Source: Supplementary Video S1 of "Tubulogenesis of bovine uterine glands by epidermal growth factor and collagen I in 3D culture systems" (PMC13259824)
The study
The authors isolate uterine gland fragments enzymatically from the endometrium of cows (uteri from an abattoir, days 11-17 after ovulation), embed them in 50% growth factor-reduced Matrigel, and test how growth factors, WNT proteins and extracellular matrix components affect their shape over 5 days.

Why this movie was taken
It is the time-lapse record of fragments cultured with 5 ng/ml EGF (epidermal growth factor). It is transmitted-light imaging without fluorescent markers, so colours report no protein. Images were taken every 20 min for a total of 5 days at 38.5°C and 5% CO2 in a CytoWatcher. The text says the video shows representative fragments. The first and last frames appear to show different fragments, so several sequences may be joined end to end; this is not stated. No untreated control is described for this file. No clock or scale bar is visible in the two frames supplied.

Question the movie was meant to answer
How, if at all, does the shape of gland fragments change over time in Matrigel with EGF?

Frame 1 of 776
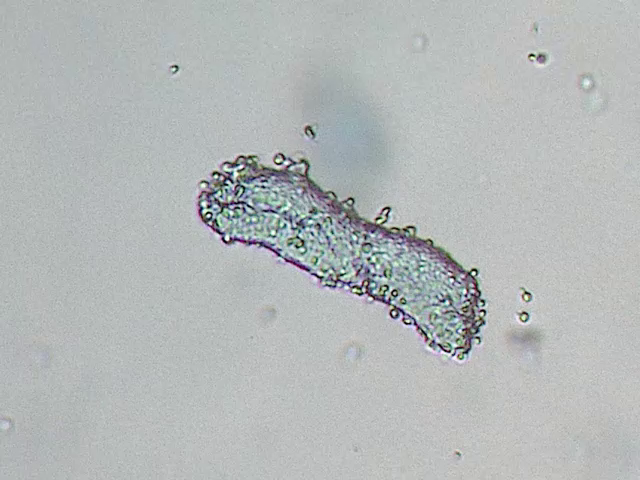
The uterine gland fragment is a short piece of epithelial tube, cut free by enzymes from the stroma that normally surrounds it. In the cow, such glands are a single layer of polarised columnar cells: their apical sides secrete into a central lumen the fluid that nourishes the early conceptus, and their basal sides rest on basement membrane and receive stromal signals. Here Matrigel, rich in laminin and collagen IV, stands in for that basement membrane, and EGF replaces one possible stromal signal. In other epithelia, EGF receptor signalling through ERK and PI3K promotes division, survival and cell movement, so the test is whether the fragment stays a tube, closes and rounds up, or sends out buds.

At the start, the fragment still has its native shape: a gently bent rod of fairly even width, with blunt ends where the gland probably broke. Its smooth flanks suggest the epithelial sheet is cohesive, and a faint lengthwise line near one end may be the lumen, though without markers neither lumen nor polarity is certain. Small round cells stud the surface, especially the ends; they are probably leftover stromal or blood cells, or epithelial cells loosened by digestion. No buds or outgrowths are visible yet.

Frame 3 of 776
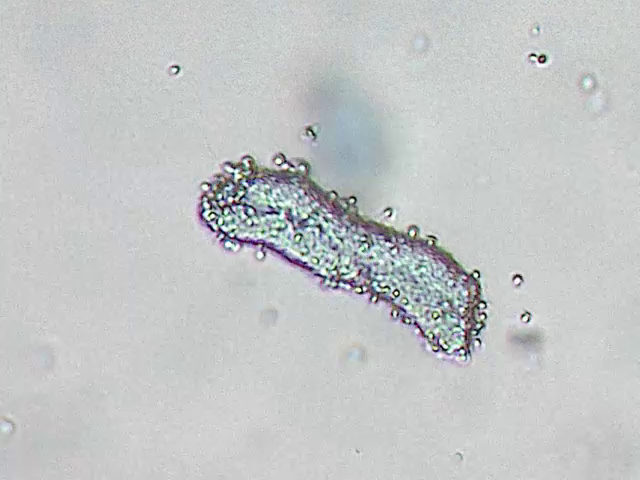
The gland epithelium holds its tubular form over about 20 min, one capture interval. Its length, bend and blunt ends are essentially unchanged, so the sheet is still cohesive, and EGF has had too little time to remodel it through growth or division.

The change is in the small cells at its surface. Several that were elongated or pressed against the flank are now rounder and stand out from it, and two or three bulge from the lower flank near the more heavily studded end, where the edge was almost smooth. They may be loosely attached cells rounding up after digestion, damaged epithelial cells being extruded, or leukocytes crawling. One free cell beyond the other end has also shifted while its neighbours barely moved, which fits crawling, though local gel movement is possible. A slight focus change may exaggerate the rounding.

The lengthwise line I suggested might be lumen is now broken into dark streaks, so that reading is weaker.

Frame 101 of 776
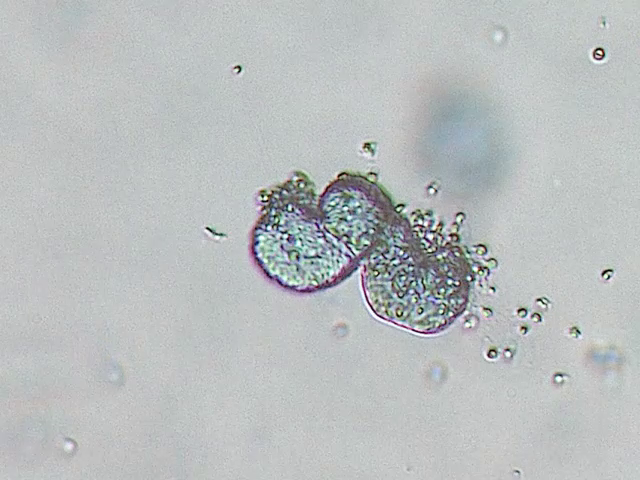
The gland is shortening and folding from a tube into a compact, three-lobed body, over about 15 h. The epithelium mainly bends at first. One end then swells along its lower flank, the other limb draws in and rounds up, and last, deep clefts separate three smooth lobes. Their combined outline covers roughly the old tube's area, so the cells are probably rearranging more than multiplying.

Actomyosin tension in a cohesive sheet, no longer held straight by stroma, could shorten and buckle the tube. Cut ends that seal and trap secreted fluid could swell the lobes, but no clear lumen is visible. Whether EGF drives this cannot be judged without a control.

The small surface cells have left the bulging faces, collected at the ends and in a recess, and some now lie scattered in the gel beyond one end. Elongated, displaced free cells strengthen the crawling interpretation, though shedding of damaged cells probably contributes.

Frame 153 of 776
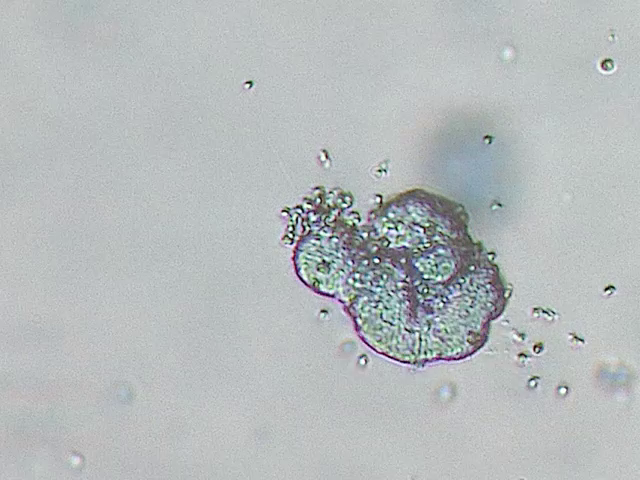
The gland epithelium is still actively folding: over about 8 h, its lobes merge, re-form and pack into a more compact cluster. The middle lobe first shifts toward the lower flank. The deep clefts then open, so the tissue briefly becomes a continuous, thick U around a recess. Finally the arms close in, and new creases mark off a small side lobe, an upper lobe and a broad, scalloped lower mass. I therefore read the earlier three lobes as temporary folds, not settled compartments or stable buds.

Such reversible reshaping fits cells that stay joined while actomyosin tension and collective movement rearrange them in a soft gel. Growth may contribute, since the outline looks slightly larger, but flattening or unfolding could do the same. The smooth outer rim shows cohesion, and no lumen is clear.

The small cells follow the folds: many gather in a loose cluster beyond the side lobe, while fewer remain on the opposite upper flank. Free cells keep changing shape and position, supporting crawling.

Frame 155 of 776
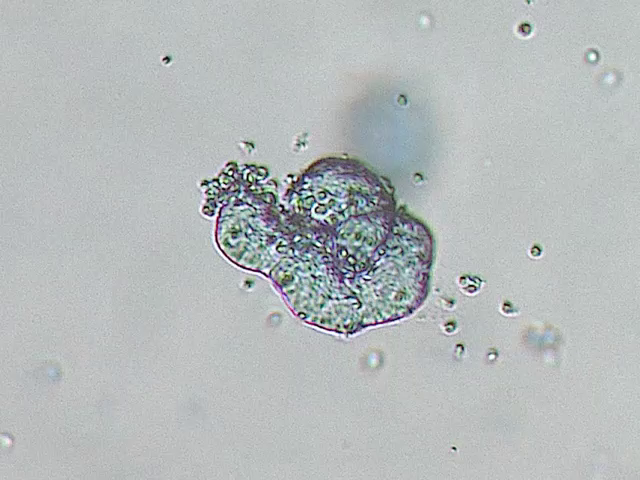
The gland epithelium is smoothing its outline while staying tightly folded, over one capture interval of about 20 min. The flank nearest the scattered free cells loses its scallops and becomes one broad convex curve. The lengthwise crease in the lower mass becomes faint, the upper lobe rounds into a dome, and the small inner lobe looks larger. Such quick loss of creases fits the epithelial sheet relaxing or redistributing tension across its junctions rather than growth, and again argues that the folds are transient. A changed focus may exaggerate some of this, especially in the inner lobe.

The gland has not migrated: it and the free cells have shifted together, so the gel or stage moved, perhaps during handling, about a day into the culture.

Relative to that shift, most free cells barely moved. Beyond the smoothed flank, an elongated pair now looks compact and rounded and a nearby single cell is hard to pick out. With the focus changed in the same frame, I cannot tell brief rounding from an optical effect, and joining by crawling is not shown.

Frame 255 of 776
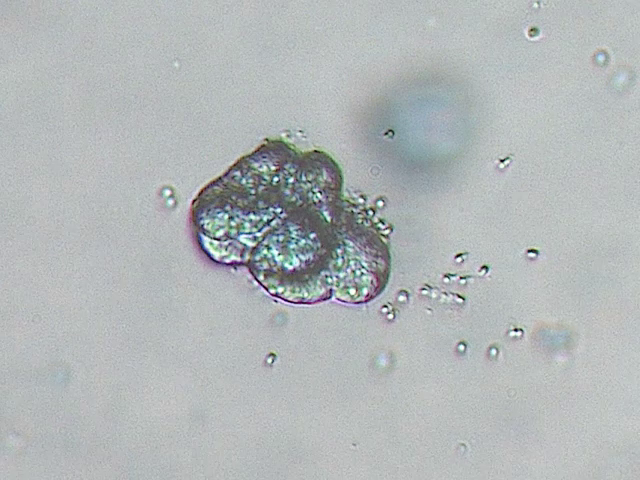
The gland epithelium keeps remodelling over about 15 h, and it still has not settled into a stable lobed form. It first rounds up around an inner lobe, then reopens into a broad crescent and splits into three thick lobes. One limb reaches out sideways and draws back, leaving a compact cluster of overlapping lobes. Most nearby free cells hold position through these later changes, so the tissue itself is moving, probably by actomyosin contraction and collective migration of joined cells, perhaps with some rolling.

The projected outline is slightly smaller, but the tissue looks darker, which fits lobes stacking in depth; net growth cannot be judged from it. No lumen is clear.

The original cluster of surface cells disperses while another gathers on the opposite flank. Two small cells lie where the withdrawn limb had reached, suggesting it shed them. In the gel beyond the once-smoothed flank, a handful of elongated cells has given way to many small bodies; dispersal, division or fragmentation of dying cells could explain this.

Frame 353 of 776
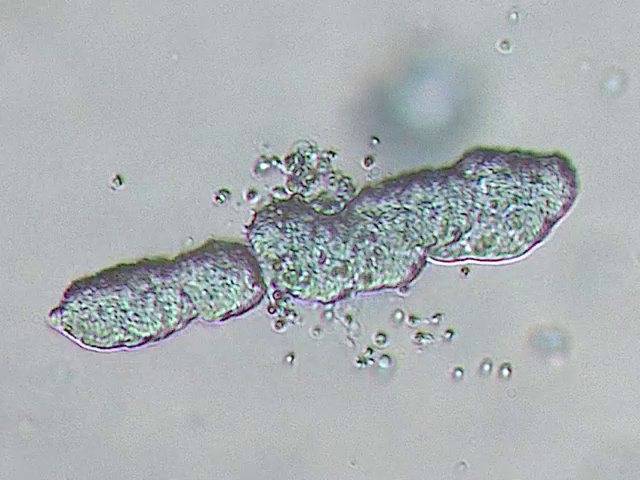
The gland epithelium reverses its compaction and extends into a long, segmented rod, over about 15 h, near the middle of the five days. One limb extends first, through the site where the earlier limb had withdrawn, perhaps along a weakened path in the gel. A second limb then bulges out opposite, lengthens and swings into line, and last the middle lobe is drawn into the axis. Blunt, smooth ends and no single-cell sprouts fit collective migration of joined cells, with intercalation probably aiding elongation.

The projected area roughly doubles. Unstacking of lobes explains part of this, since the tissue looks lighter, but growth now seems likely too: the rod also covers about twice the area of the original, unfolded tube and is about 1.8 times as long. Creases between neighbouring lobes become shallow, except one deep cleft that may be severing a segment. No lumen is clear.

Small rounded and swollen bodies build up into a clump beside the middle segment and stay behind as it moves, which fits shedding of dying cells.

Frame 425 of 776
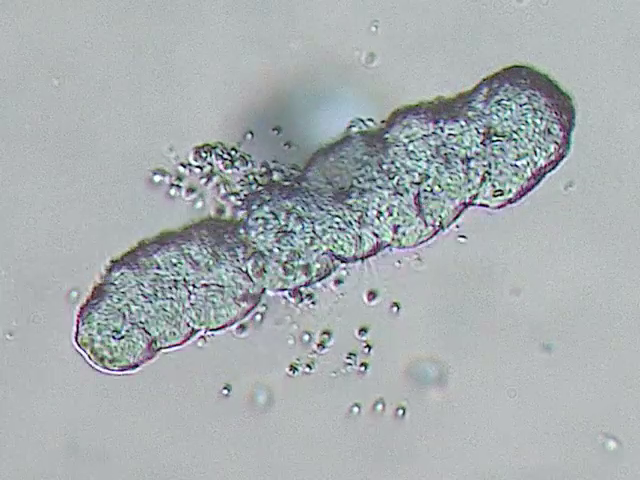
The gland epithelium now travels lengthwise as one body. Measured against the free cells in the gel, the end nearer the cleft is drawn in steadily while the opposite end advances, each by about a quarter of the gland's length in 11 h. Overall length hardly changes, so this is translocation more than elongation. Joined cells probably pull on matrix at the front while actomyosin retracts the rear; faint streaks in the gel beside the lower flank may be matrix under tension. The leading end bends into a hook and straightens again, so it is still exploring rather than forming a fixed bud.

The rear segment shortens and thickens, and the total outline grows by about a quarter, mostly in width, which growth or flattening could explain. The deep cleft narrows to broad contact, so my suggested severing did not occur. The clump of small bodies broadens along the flank, consistent with continued shedding. No lumen is clear.

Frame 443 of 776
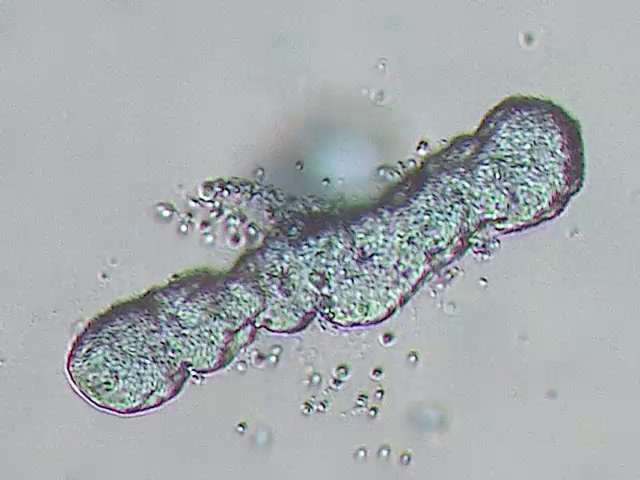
The gland epithelium has largely stopped travelling and now remodels in place. Measured against the free cells in the gel, the leading end barely advances, while the rear end stops drawing in and reaches slightly outward, so the earlier front-rear polarity was not lasting. Overall length hardly changes.

What changes is the wall: bulges and constrictions form and vanish all along the rod. The rear segment pinches into two lobes, smooths, then becomes scalloped again, and a dark bulge behind the leading lobe appears and is gone a few frames later. Such fast, reversible change fits shifting actomyosin tension and cells sliding past one another, or rolling of the tube about its long axis, better than growth. No indentation settles into a lasting bud or branch.

Small bodies newly gather in the notch beneath the leading lobe and then stay nearly fixed in the gel as the lobes reshape beside them. Others stand clear where the upper flank has receded, which fits continued shedding. No lumen is clear.

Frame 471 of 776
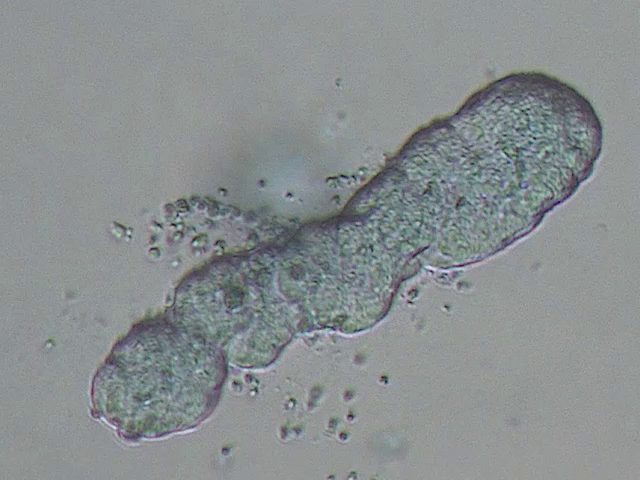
The gland epithelium is travelling lengthwise again, so the halt I described was only a pause and the front-rear polarity has returned in the same direction. Measured against the free cells in the gel, the rear end draws in steadily while the leading end advances by a similar distance, with little net elongation. Traction at the front and actomyosin contraction at the rear remain the likely pair.

The two ends also diverge in shape. The leading segment narrows and widens repeatedly, ending as a broad, smooth club, while the rear lobe rounds into a near-sphere behind a deep constriction. Sharp folds in the middle come and go. The rear may be pinching off, but earlier clefts reopened. Small bodies now protrude at its tip, which could be shedding or blebbing.

Two dark round spots in the middle segments may be dying cells or small cavities, but the lighting and field shifted just before, perhaps during handling, so they may only have become visible.

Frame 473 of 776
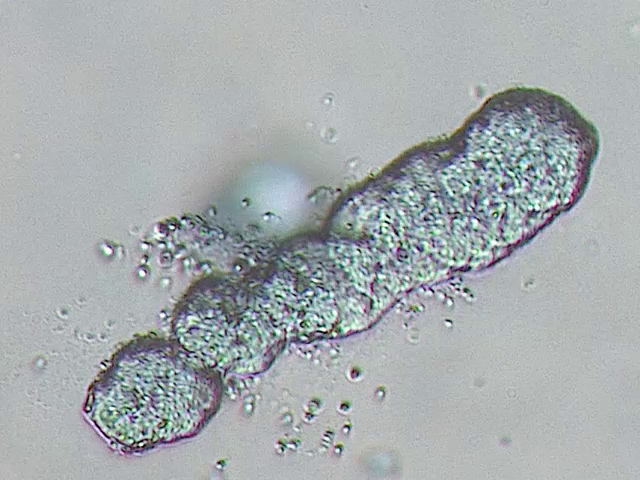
The gland epithelium is redistributing its folds while its two ends stay put, over one capture interval of about 20 min. Relative to the free cells in the gel, which share one drift of the field, neither end moves appreciably; so short a view cannot show whether the lengthwise travel has paused. The sharp fold on the lower flank behind the leading club opens into a nearly straight edge, while indentations deepen on the opposite flank. The middle segment also rounds away from the rear lobe, sharpening the constriction between them, although the two still touch. With so little time and net displacement, local actomyosin tension and rearrangement of joined cells explain this better than growth, and separation remains unproven.

The dark round spots are no longer recognisable, but the lighting, focus and contrast changed abruptly between the two views, so this says little about whether they are lasting cavities or dying cells. The rear tip becomes more angular and its protrusions less distinct, fitting retracted blebs or lost cells, though the same change could hide them. It also exaggerates the granular texture and small bodies, so I cannot infer new cell death.

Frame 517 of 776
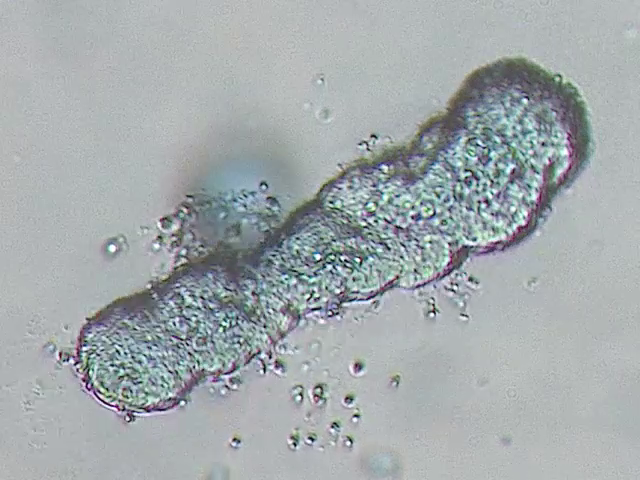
The gland epithelium is rejoining its rear lobe to the rest of the rod, so the suggested pinching off did not happen. The deep constriction first shallows as the lobe swings into line, while a rounded bulge appears briefly beside it on the lower flank. The two segments then share a nearly continuous outline. A crease returns once and fades, so the join is still being remodelled. This speed fits cells that stayed connected redistributing tension and sliding together better than new growth filling a gap.

The front half flexes instead of advancing: it bends up at a narrow waist, straightens, bends again, and finally scallops with a sharp fold behind the club. Overall length hardly changes. Free cells around the gland shift by different amounts, so small displacements of its ends are uncertain; uneven gel strain, possibly from traction, could contribute.

Small bodies now sit at the rear tip and in a group on the upper flank, fitting continued shedding. Still no bud lasts, and no lumen is clear.

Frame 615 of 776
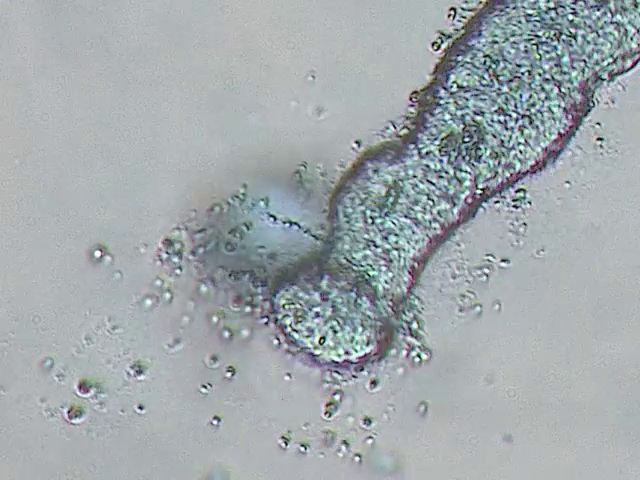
The gland epithelium resumes its lengthwise travel in the same direction as before. Against nearly stationary free cells in the gel, the rear end draws in steadily, by about a third of the gland's own length over about 15 h, while the front swings, straightens and passes out of view. Joined cells probably keep up traction ahead and actomyosin contraction behind, but total length, and so elongation, can no longer be measured.

The front half loses most of its scallops and becomes a thick, smoother-flanked rod. It looks broader, which growth, flattening or tissue shifting forward could explain. The rear lobe instead shortens, swings and rounds up behind a renewed deep crease; earlier creases reopened, so this does not show separation.

Small bodies accumulate along both flanks and remain in the vacated track, including two large round ones, supporting shedding. Dark spots over the rod's middle come and go too much to follow as it slides past, so whether they lie inside the epithelium is open. No lumen is clear.

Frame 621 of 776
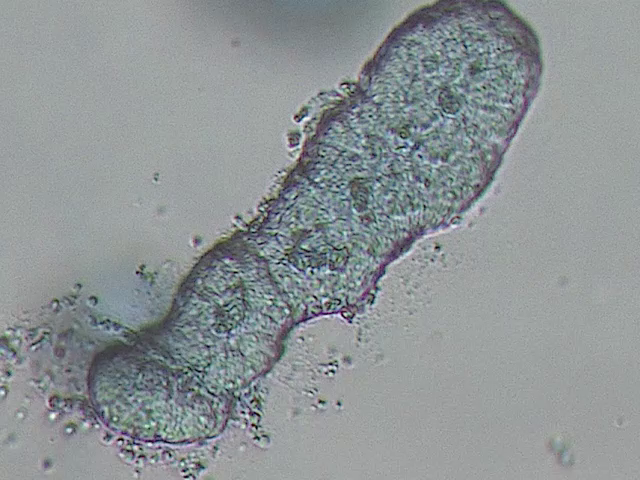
The gland epithelium keeps drawing in its rear while refolding just ahead of it. Measured against nearly stationary free cells, the far edge of the rear lobe retracts by about a quarter of the lobe's depth as the lobe broadens sideways, leaving small bodies along its trailing margin. The deep crease ahead of the lobe becomes shallower on the lower flank, so separation again looks unlikely. A new step and crease instead mark off the next segment. Shifting actomyosin tension between joined cells explains this paired opening and folding better than growth.

The field was then moved, bringing most of the front into view: a broad, smooth, rounded club without buds or single-cell sprouts, which fits collective advance of a cohesive sheet. With nearly the whole gland visible, its length is close to that before the front left view, so the long travel did not stretch it.

Sharper focus and dimmer light reveal more dark spots within the gland outline and none like them in the open gel, so they probably lie in or on the epithelium. No continuous lumen is clear.

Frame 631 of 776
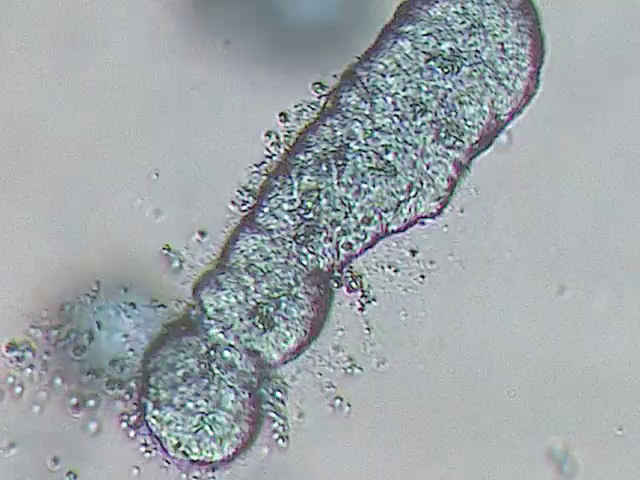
The gland epithelium is partitioning its rear half into rounded segments. Measured against nearly stationary free cells, the rear lobe withdraws from its outer side, swings into line with the rod and rounds into a near-sphere, with its tip reaching slightly backward. Creases deepen on both flanks ahead of it, and the next segment rounds up too. Joined cells probably let go of the gel on that side while cortical actomyosin tension rounds the lobe. The crease I described as becoming shallower has re-formed, but a broad neck remains, so separation is unproven.

Farther forward, a waist on the upper flank sharpens and then smooths out, while a fold on the lower flank persists. The front slips partly out of view, consistent with a modest advance.

The dark spots that I can still follow, in the second segment and the leading club, now move with the tissue, so they probably lie in or on the epithelium. Small bodies stay where the lobe withdrew, fitting earlier shedding.

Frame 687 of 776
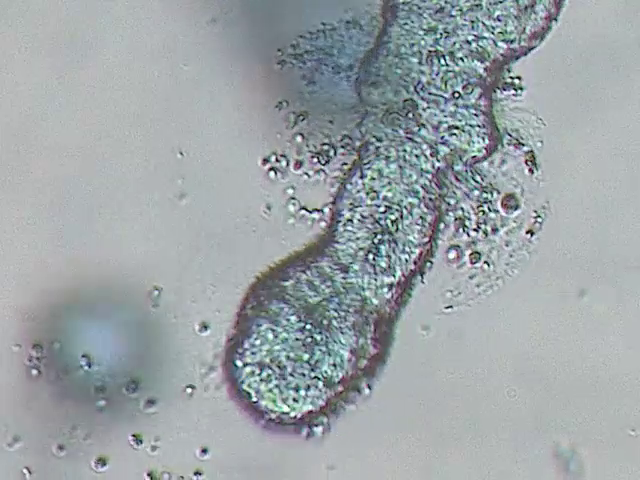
The gland epithelium merges its rear segments instead of separating them, so the partitioning I described was another temporary fold. The rear crease first shallows, a waist forms farther forward, and the two rear segments then join into one broad club. Measured against nearly stationary free cells, this club sweeps outward over the old cluster of small bodies, then swings back toward the lower flank. The net draw-in of its tip is modest. Joined cells probably shift grip and actomyosin tension from one side to the other.

Ahead of the club, the formerly thick rod narrows into a longer, smoother neck as tissue farther forward leaves view. Traction from the front could stretch it, helped by intercalation, but total length cannot be measured.

Small bodies, some large and round, build up on both flanks of the neck. A curved band of debris beside the lower flank may mark space the tissue vacated or the edge of disturbed gel. This fits continued shedding, though the sweeping club probably also displaced or collected bodies. No lumen is clear.

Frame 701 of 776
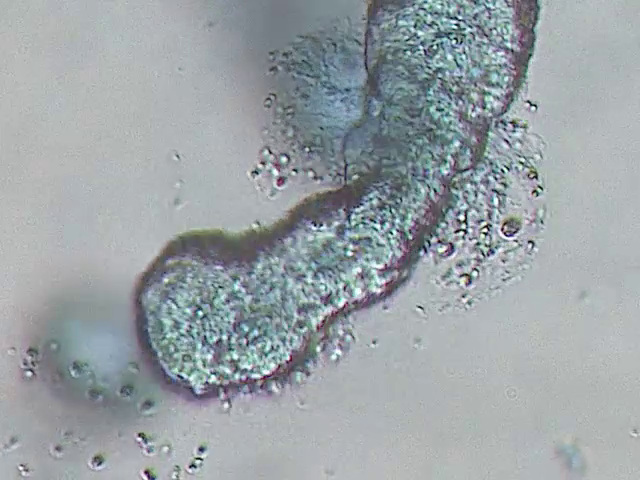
The gland epithelium reverses its earlier draw-in at the rear: the club sweeps steadily back to the outer side and reaches into gel beyond, while distant free cells hardly move. The joined cells there probably regain traction on the matrix. The neck bends with the club, its upper flank turning concave, and the waist between them widens. The previous swing toward the lower flank was therefore another exploratory move.

Ahead of the neck, the sharp step on the lower flank first overlaps the next segment, then flattens. A paler, thin-edged bulge emerges opposite; it could be a thinner fold of epithelium or a fluid-filled blister, but not clearly a lumen. Debris beside the neck shifts slightly rearward, so the gel is probably dragged or pushed locally. More tissue is in view, which rearward sliding or unfolding explains better than rapid growth.

Small bodies form a row along the club's trailing flank and partly follow it, so some remain attached; this fits ongoing shedding or collected debris.

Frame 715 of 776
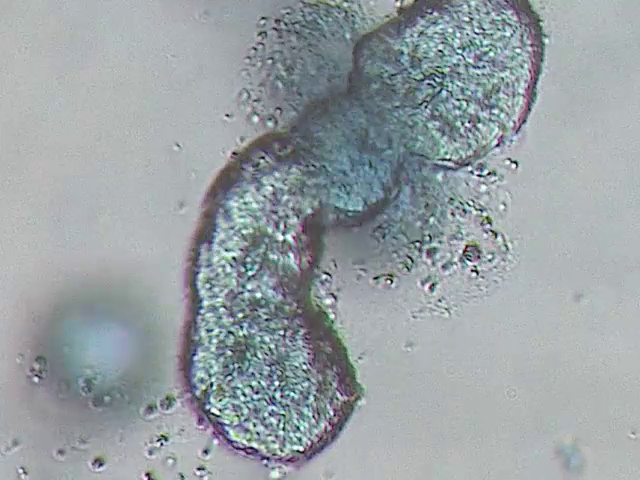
The gland epithelium reverses its rear sweep once more and buckles into a zigzag of three segments. After a brief lull, the club rounds into a ball and swings quickly away from the outer side toward the lower flank, while distant free cells stay put. The arm behind it flips its curve, its outer flank now convex and its inner flank deeply notched. The crease between club and arm then softens, so they remain one piece. Joined cells probably transfer grip and actomyosin tension to the opposite flank; the club's new pointed corner may be an adhesion site or a fold.

The pale bulge expands into a whole middle segment that looks blurred, so it is more likely epithelium bent out of the focal plane than the blister I suggested. Ahead of it, a broad lobe rounds up and slides rearward into view. Debris beside the middle segment also shifts rearward, fitting compression that buckles the tube and drags nearby gel. No lumen is clear, and growth cannot be judged.

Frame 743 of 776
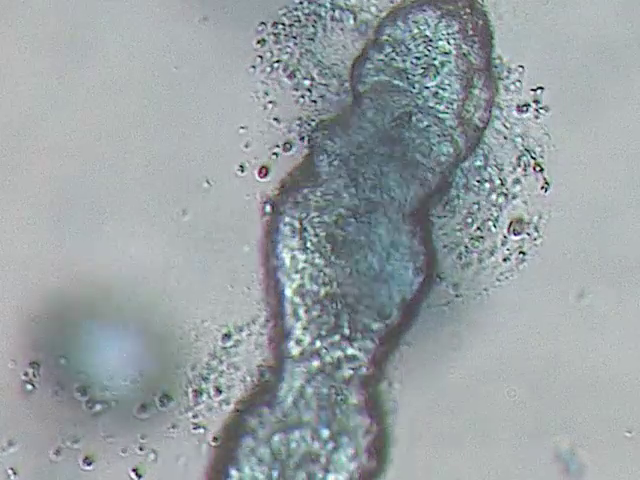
The gland epithelium unbuckles its zigzag and advances in the direction I have been calling rearward, so that end now behaves as the leading one. The club pushes quickly past the old free-cell field and out of view, drawing the notched arm and out-of-focus middle segment into line behind it; later the arm mainly reshapes. At the opposite end, the broad lobe follows, narrows and brings a rounded cap into view. If that cap is the true front and not a fold, the whole fragment has reversed its travel. Distant free cells hardly move, so joined cells are probably pulling on matrix at the club while actomyosin retracts the other end.

Fine streaks appear in the gel beside the lobe and then fade, which fits transient matrix strain. Debris on the lower flank is pushed outward as the middle segment straightens past it, and small bodies remain where the club withdrew. Several creases open and close, and the deep one beside the lobe softens into a continuous outline. No lasting bud or clear lumen forms, and growth cannot be measured.

